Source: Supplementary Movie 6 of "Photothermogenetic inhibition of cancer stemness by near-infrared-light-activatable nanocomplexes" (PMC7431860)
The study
The authors make carbon nanohorn particles that turn near-infrared light into heat, coat them with PEG and attach an antibody to TRPV2, a heat-sensitive calcium channel in the cell membrane. They test what these particles (TRPV2-PCNH) plus a 1064-nm laser do to cultured cancer cells and to tumours in mice.

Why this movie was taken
It is a repeated-stimulation test. Live U2OS human osteosarcoma cells, stably overexpressing mCherry-tagged TRPV2, were pretreated with TRPV2-PCNH (in the calcium experiments, 100 µg/ml for 24 h), loaded with the calcium dye Fluo-8 and exposed to the laser more than once through a fluorescence microscope. Green is Fluo-8, brighter when calcium inside the cell rises; the mCherry tag is not visible in the frames supplied. Single panel. Related single-exposure movies used 1 s at 0.7 W; the number, timing and position of the exposures here are not stated. No clock or scale bar is visible in the frames supplied, and the frame interval is not given.

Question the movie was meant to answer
How does the calcium signal in these cells behave over successive laser exposures?

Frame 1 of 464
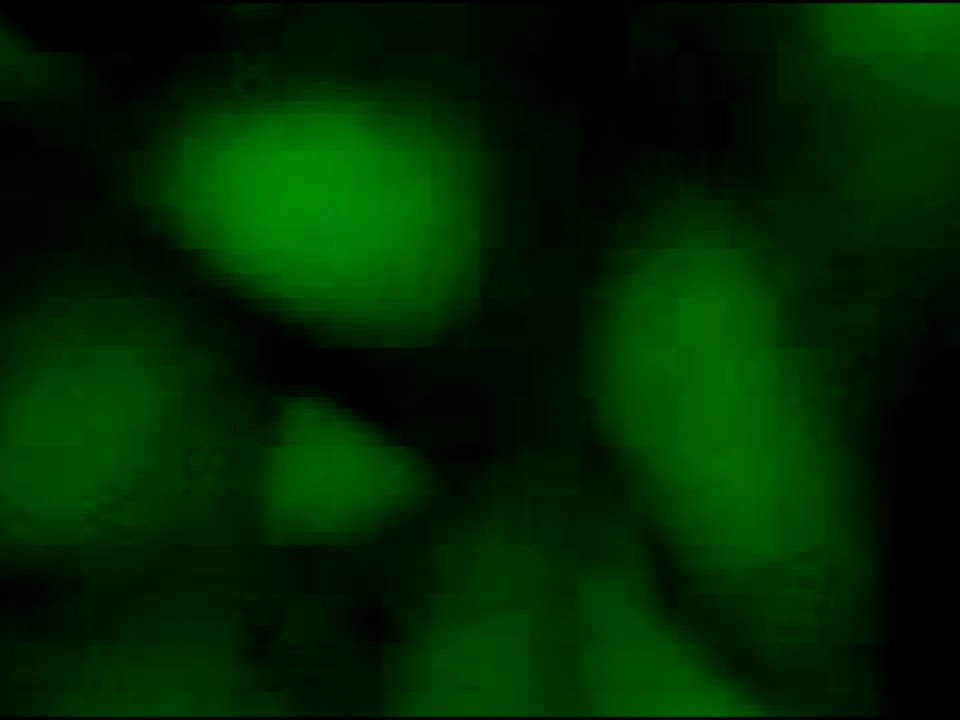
These are osteosarcoma cells that overexpress TRPV2, a calcium-permeable channel in the plasma membrane. At rest, a cell holds cytosolic calcium near 100 nM, about ten-thousandfold below the medium, by pumping it out across the plasma membrane and into the endoplasmic reticulum. Opening even a small fraction of the channels should therefore let calcium rush in. TRPV2 on its own typically needs temperatures above about 50 °C, so the antibody on the nanohorns is meant to put the heater right beside the channel, where a brief near-infrared exposure could open it without cooking the whole cell. Repeating the exposure asks whether the cells can clear the calcium and respond again, or whether the channels desensitise, the stores run down, or the membrane is damaged and calcium stays high.

The cells are probably near their resting state now: roughly half a dozen or more carry moderate, smooth Fluo-8 signal, and none shows a saturated flash or a local hot spot. One rounded cell is brighter than its neighbours, but Fluo-8 is a single-wavelength dye, so uneven loading or a thicker cell body could explain that as well as higher calcium. Each cell is best judged against its own starting level, and one frame cannot exclude an earlier exposure.

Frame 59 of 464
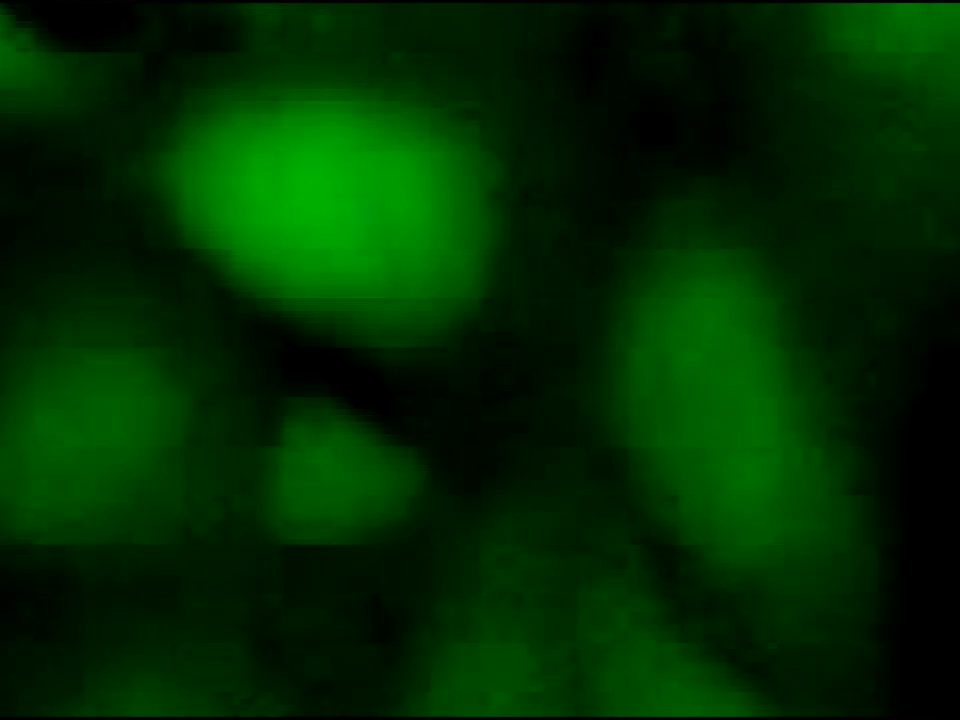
The cells toward the upper left are now raising their cytosolic calcium, probably the start of a first response to the laser. Fluo-8 is flat in every cell for about 45 frames, drops in all of them within a couple of frames, then climbs unevenly. The cell at the upper left edge and the thin region between it and the rounded cell rise first and furthest, to more than twice their starting level. The rounded cell stands about a quarter above its own start and the left-hand cell about a sixth, while the elongated, small angular and lower-edge cells are only back near baseline. That uneven gain argues against a simple change in illumination and fits cells differing in nanohorn load, TRPV2 level or local heating.

The preceding dip occurred in all the cells together, so it is unlikely to be coordinated calcium clearance. Heating lowers the fluorescence of many dyes, so the dip may mark the laser switching on; in companion movies, laser-exposed cells without nanohorns also dim together, by only a few per cent and without this rise. The cell margins do not soften during the dip, which makes a focus shift less likely. The rise fills the responding cells too broadly to separate TRPV2 entry from store release. The rounded cell keeps its outline, with no visible blebbing or dye loss.

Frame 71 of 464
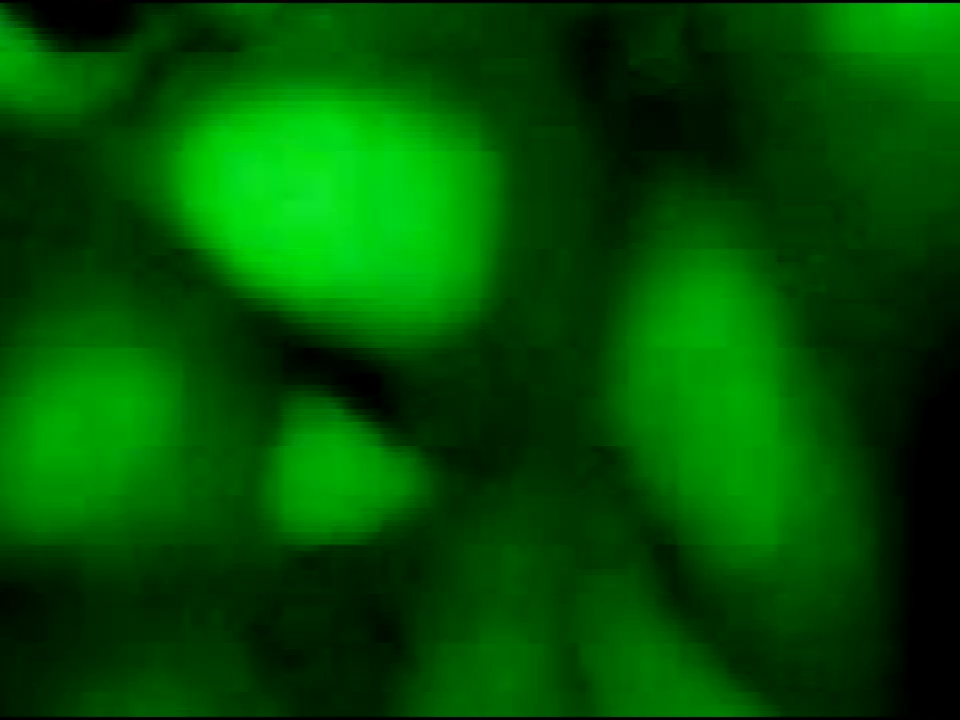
The calcium response is spreading across the field, from the upper left to nearly every cell in view. The rounded cell keeps loading calcium, its Fluo-8 climbing steadily and then more slowly. The left-hand and small angular cells climb to about 1.8 times their level at the start of this interval and the elongated cell to about 1.6 times. The lower-edge cells rise last, to about one and a half times. The cells that had only regained baseline in the last note were therefore late rather than unresponsive.

The order of onset follows position, with roughly a dozen frames between the upper left and the lower edge. Heating strongest near the upper left would explain that gradient, with differences in nanohorn load or TRPV2 level added on top. A messenger passed from cell to cell is also possible, although no sharp front is visible. Calcium-triggered release from the endoplasmic reticulum could accelerate the late rises. The last step lifts all cells and the dim surroundings together, about 24 frames after the shared dip, so part of it is probably dye recovering as it cools. The rounded cell is nearing the top of the display range, which may compress further gain. Cell outlines remain intact.

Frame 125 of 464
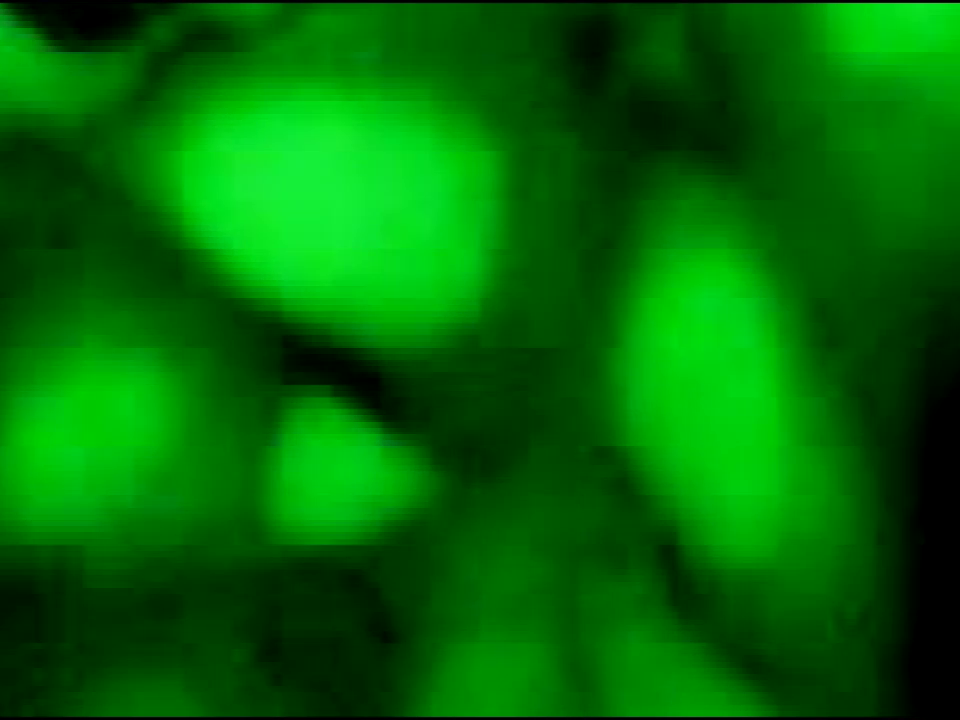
The cells are moving from rapid calcium loading to a high plateau, where entry and removal are probably close to balance. Fluo-8 jumps in the elongated, left-hand and small angular cells early in the interval, then climbs in smaller steps. The elongated cell gains most and levels off late. The rounded cell flattens first, though near-saturated display could hide further gain. Dye recovering as it cools should only restore baseline, so these gains well beyond it favour a real calcium rise.

No cell shows a clear fall yet. Calcium pumps and endoplasmic reticulum uptake are probably working, but something is still supplying calcium: TRPV2 slow to close, store-operated entry following store release, or a mild membrane leak. Intact outlines and retained dye argue against gross rupture. Dimmer margins and thin spread areas brighten too, consistent with calcium rising throughout the cells, though out-of-focus light contributes. Without visible laser timing, a further exposure cannot be excluded.

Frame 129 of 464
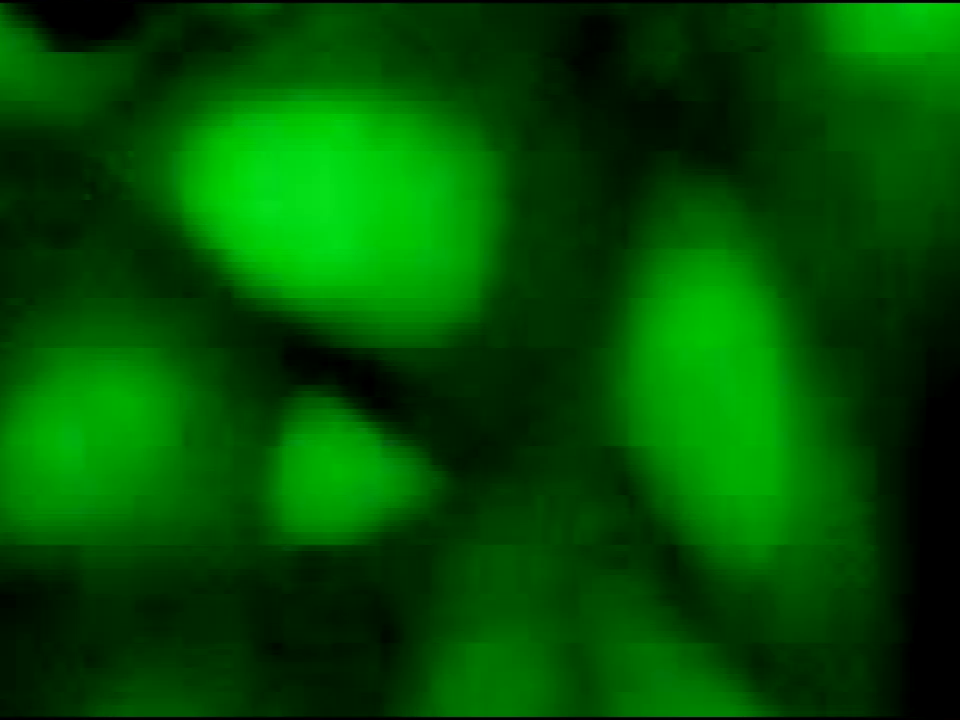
The cells are probably being heated again, so this abrupt drop in Fluo-8 signal is more likely a change in the dye than rapid calcium removal. After the long plateau, the rounded, elongated, left-hand and small angular cells all dim within a few frames, and so do the thin areas between them. Pumps working separately in each cell should give staggered declines, as the rises were staggered, whereas warming lowers dye brightness everywhere at once. The same shared dip came before the first calcium rise, so this one may mark a second laser exposure, although a focus or illumination change could look similar.

Some calcium clearance could be hidden underneath, because the pumps and endoplasmic reticulum should be facing a high load. The cells keep their outlines, and such simultaneous fading argues against individual membranes rupturing and losing dye. A rebound above the plateau would support renewed calcium entry, while slow, cell-specific declines would point to clearance.

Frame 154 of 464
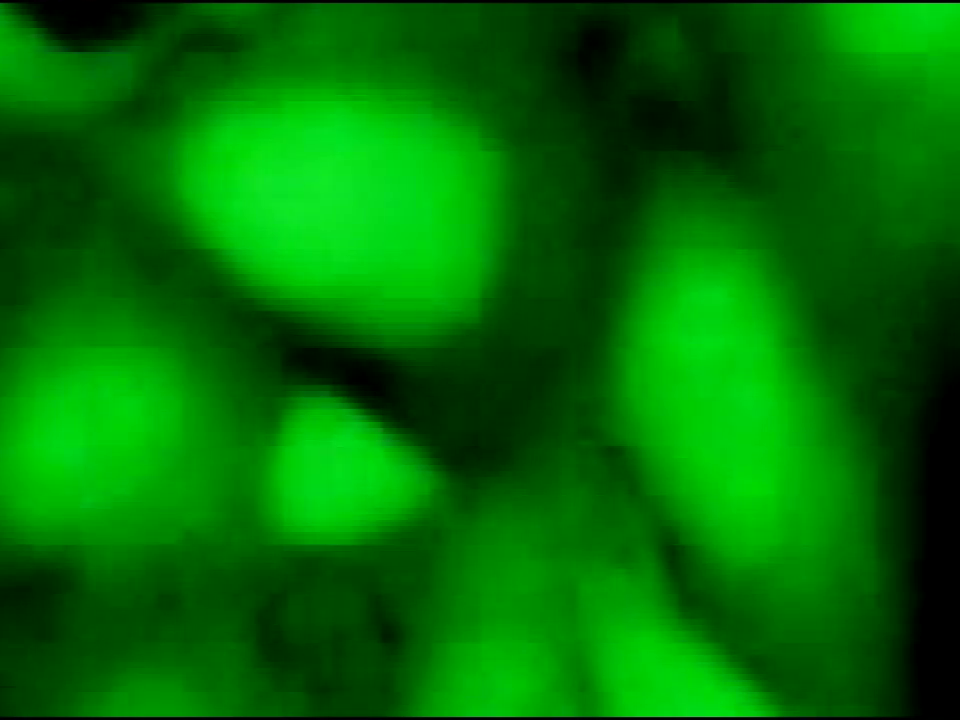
The cells probably come out of a second heating period having taken in more calcium during it. Fluo-8 first sinks a little further in all cells, then turns upward while they are still dim: the left-hand, small angular and elongated cells regain some 5 to 10 per cent over several frames and then ease back. The cells at the lower edge keep climbing instead, the left-hand one by about a quarter and the right-hand one by more than half. The rounded cell mostly drifts down. Near the end, Fluo-8 jumps in all cells and in the thin areas between them.

The shared step down and later step up fit dye dimming while warm and recovering as it cools, so the final jump alone is not evidence of sudden calcium entry. The gains inside the dim period are better evidence, because warming alone should not brighten the dye and should not act so differently from cell to cell. Renewed TRPV2 entry, perhaps with store release, could explain them, with slow clearance or further warming behind the later easing. The strongest gains come in the cells that responded last and least to the first exposure, which therefore had the most room to load. Outlines remain intact, and no cell has clearly returned to rest.

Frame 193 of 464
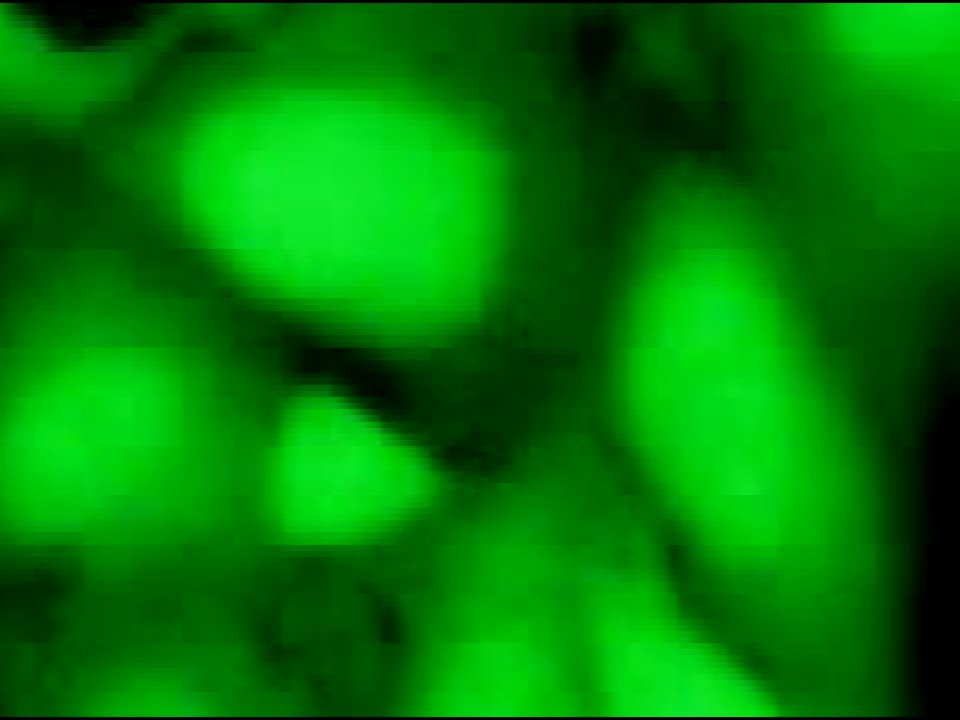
The cells hold calcium at a plateau that is higher than the one before the probable second heating, so that exposure added calcium, most of all in the cells that had lagged. Fluo-8 rises modestly in nearly every cell at the start of the interval, which is probably the last of the dye's recovery as it cools, then stays almost flat. The two lower-edge cells between the small angular and elongated cells settle roughly half again or more above their previous plateau. The left-hand, small angular and elongated cells gain about 5 to 12 per cent, and the rounded and upper-left cells none. Dye recovery alone should only restore the old level, so the excess favours renewed entry through TRPV2, perhaps with store release.

The absence of a decline suggests that calcium is still being supplied, through TRPV2, store-operated channels or a mild leak, or that the pumps are slowed. Fluo-8 may be approaching saturation, and display compression in the rounded cell could hide further gain there. Outlines and dye are retained, so gross rupture remains unlikely.

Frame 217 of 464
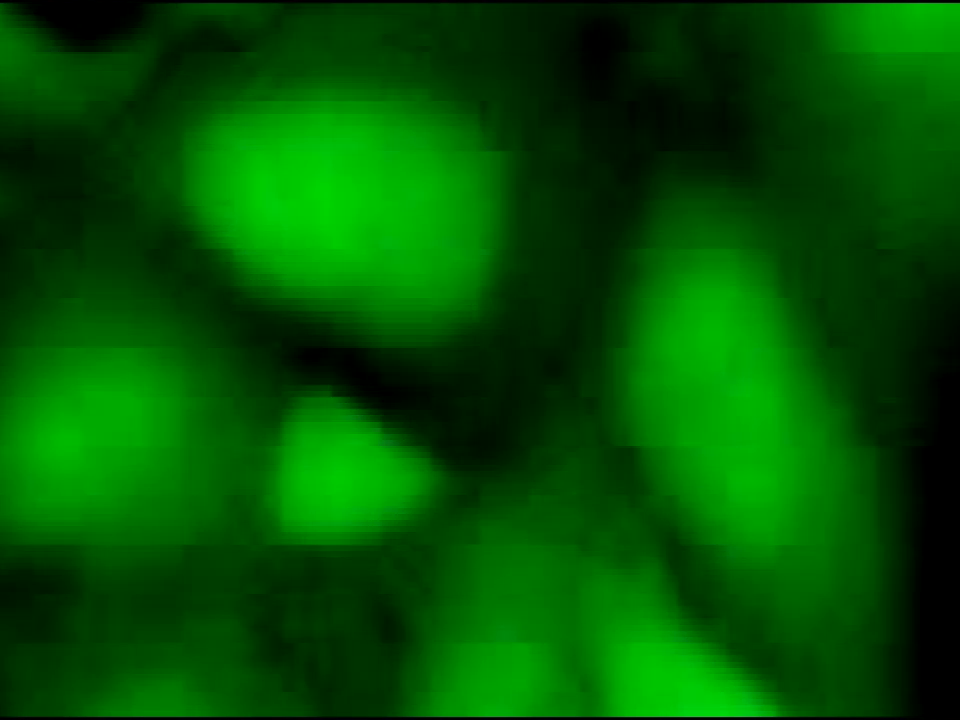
The cells are probably being heated a third time, and this looks like dye dimming by warmth more than calcium being cleared. Fluo-8 falls in the rounded, elongated, left-hand and small angular cells together, and in the thin areas between them. The fall is steepest over the first several frames, then slows to a near-plateau. That shape fits cells warming toward a steady temperature, whereas bleaching should be more gradual and pumps should act at different rates in different cells. A focus or illumination change remains possible.

Within the dim period no cell clearly gains beyond flicker, unlike the lower-edge cells during the previous one. New TRPV2 entry may be weaker because channels have desensitised, stores are depleted or the calcium gradient is smaller, but dye dimming or near-saturation could hide it. Some clearance may contribute to the slow late drift, most noticeable in the elongated cell. Outlines and dye are retained; the level after cooling will be the better test.

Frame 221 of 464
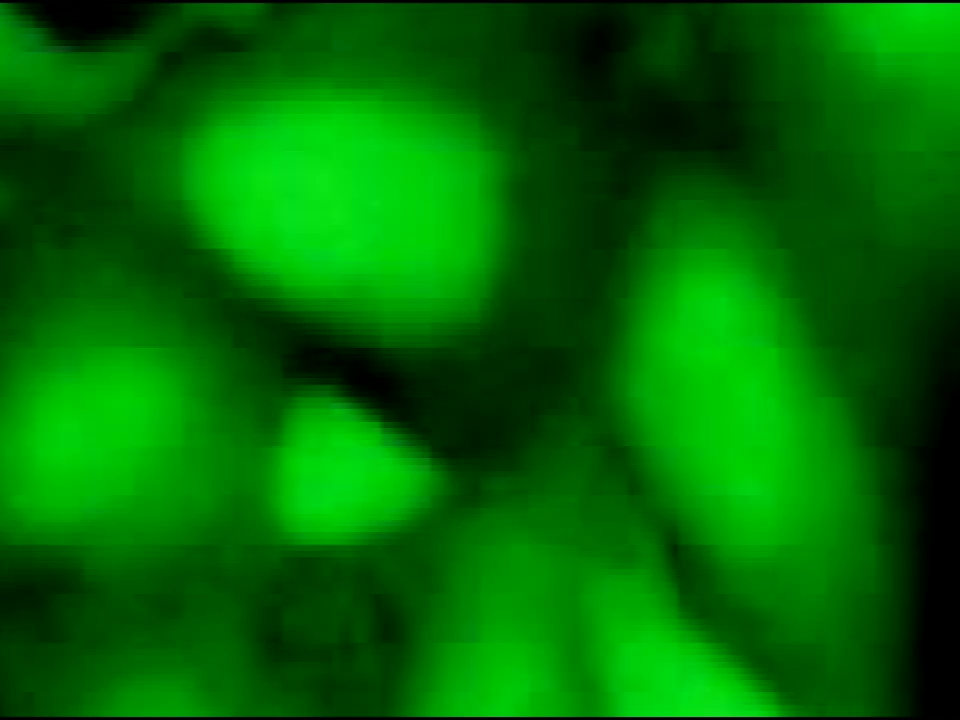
The cells are probably cooling after the third heating, and their calcium appears to have stayed high throughout it. Fluo-8 brightens in the rounded, elongated, left-hand and small angular cells together, and in the thin areas between them, with a modest step followed by a larger one. The first calcium response was staggered from cell to cell, so this synchrony favours dye regaining brightness as it cools over a fresh burst of TRPV2 opening, though refocusing or an illumination change could look similar.

The elongated cell recovers strongly along with its neighbours, which weakens the earlier suggestion that its late drift was calcium clearance. Pumped-out calcium would not return so quickly without new entry or store release. Such entry could still be hidden within the shared rise, and the rounded cell is again near the display limit. Whether Fluo-8 settles above the earlier plateau will show if this exposure added calcium. Outlines and dye are retained.

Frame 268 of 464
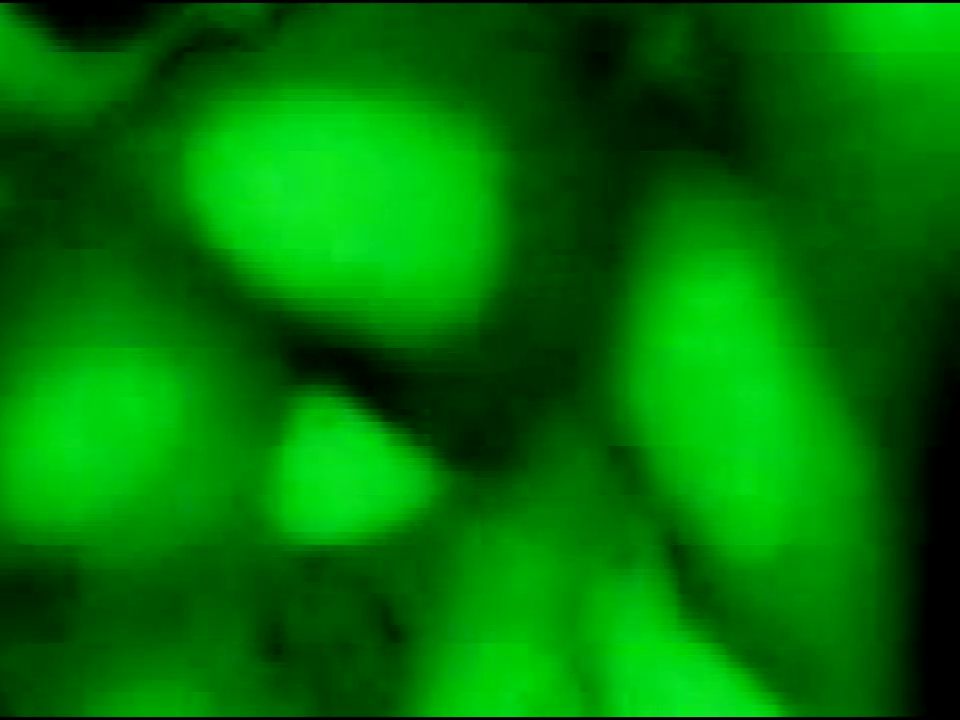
The cells have settled on a sustained high-calcium plateau after the probable third heating, with no sign of returning to rest and no sign of added calcium. Fluo-8 rises a little in the rounded, small angular, elongated and lower-edge cells early in the interval, along with the thin spread areas, then holds nearly flat. That brief shared gain probably completes the dye's recovery on cooling. The new plateau lies at or a few per cent below the one after the second heating in the cell bodies, and about 10 to 17 per cent below it in the upper-left cell and the thin areas.

This differs from the second exposure, which lifted most cells. Desensitised channels, depleted stores or a smaller calcium gradient could explain the missing gain, and bleaching or slow clearance the small loss. Fluo-8 near saturation could hide modest loading in the brightest cells. Even so, the long flat stretch suggests that a continuing supply offsets pumps that would normally lower cytosolic calcium once TRPV2 closes, or that heat and calcium load have weakened them. Retained dye and steady outlines still argue against gross membrane rupture.

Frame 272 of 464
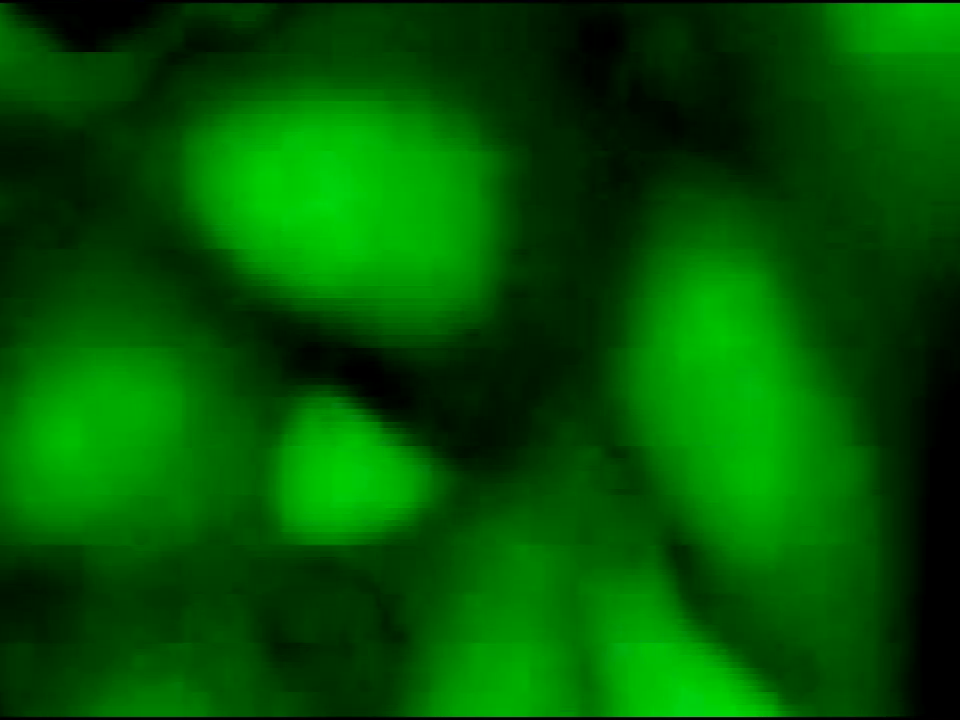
The cells are probably being heated a fourth time, with Fluo-8 dimmed by warmth before any change in calcium can be read. Signal falls in the rounded, left-hand, elongated, small angular and lower-edge cells together, and in the thin spread areas. Most of the loss comes in the first half of this short interval and less in the second, as expected of cells warming toward a steady temperature.

The last three drops began roughly 70 to 75 frames apart, each after a flat plateau. Such regular recurrence fits repeated laser exposures better than chance focus drift, though the laser itself is not visible. The left-hand and elongated cells seem to lose proportionally more than the small angular cell, perhaps through uneven heating or some calcium gain offsetting the dimming in the latter, but near-saturated display makes this comparison weak. No cell brightens against the trend, so new TRPV2 entry is not evident, and outlines remain intact.

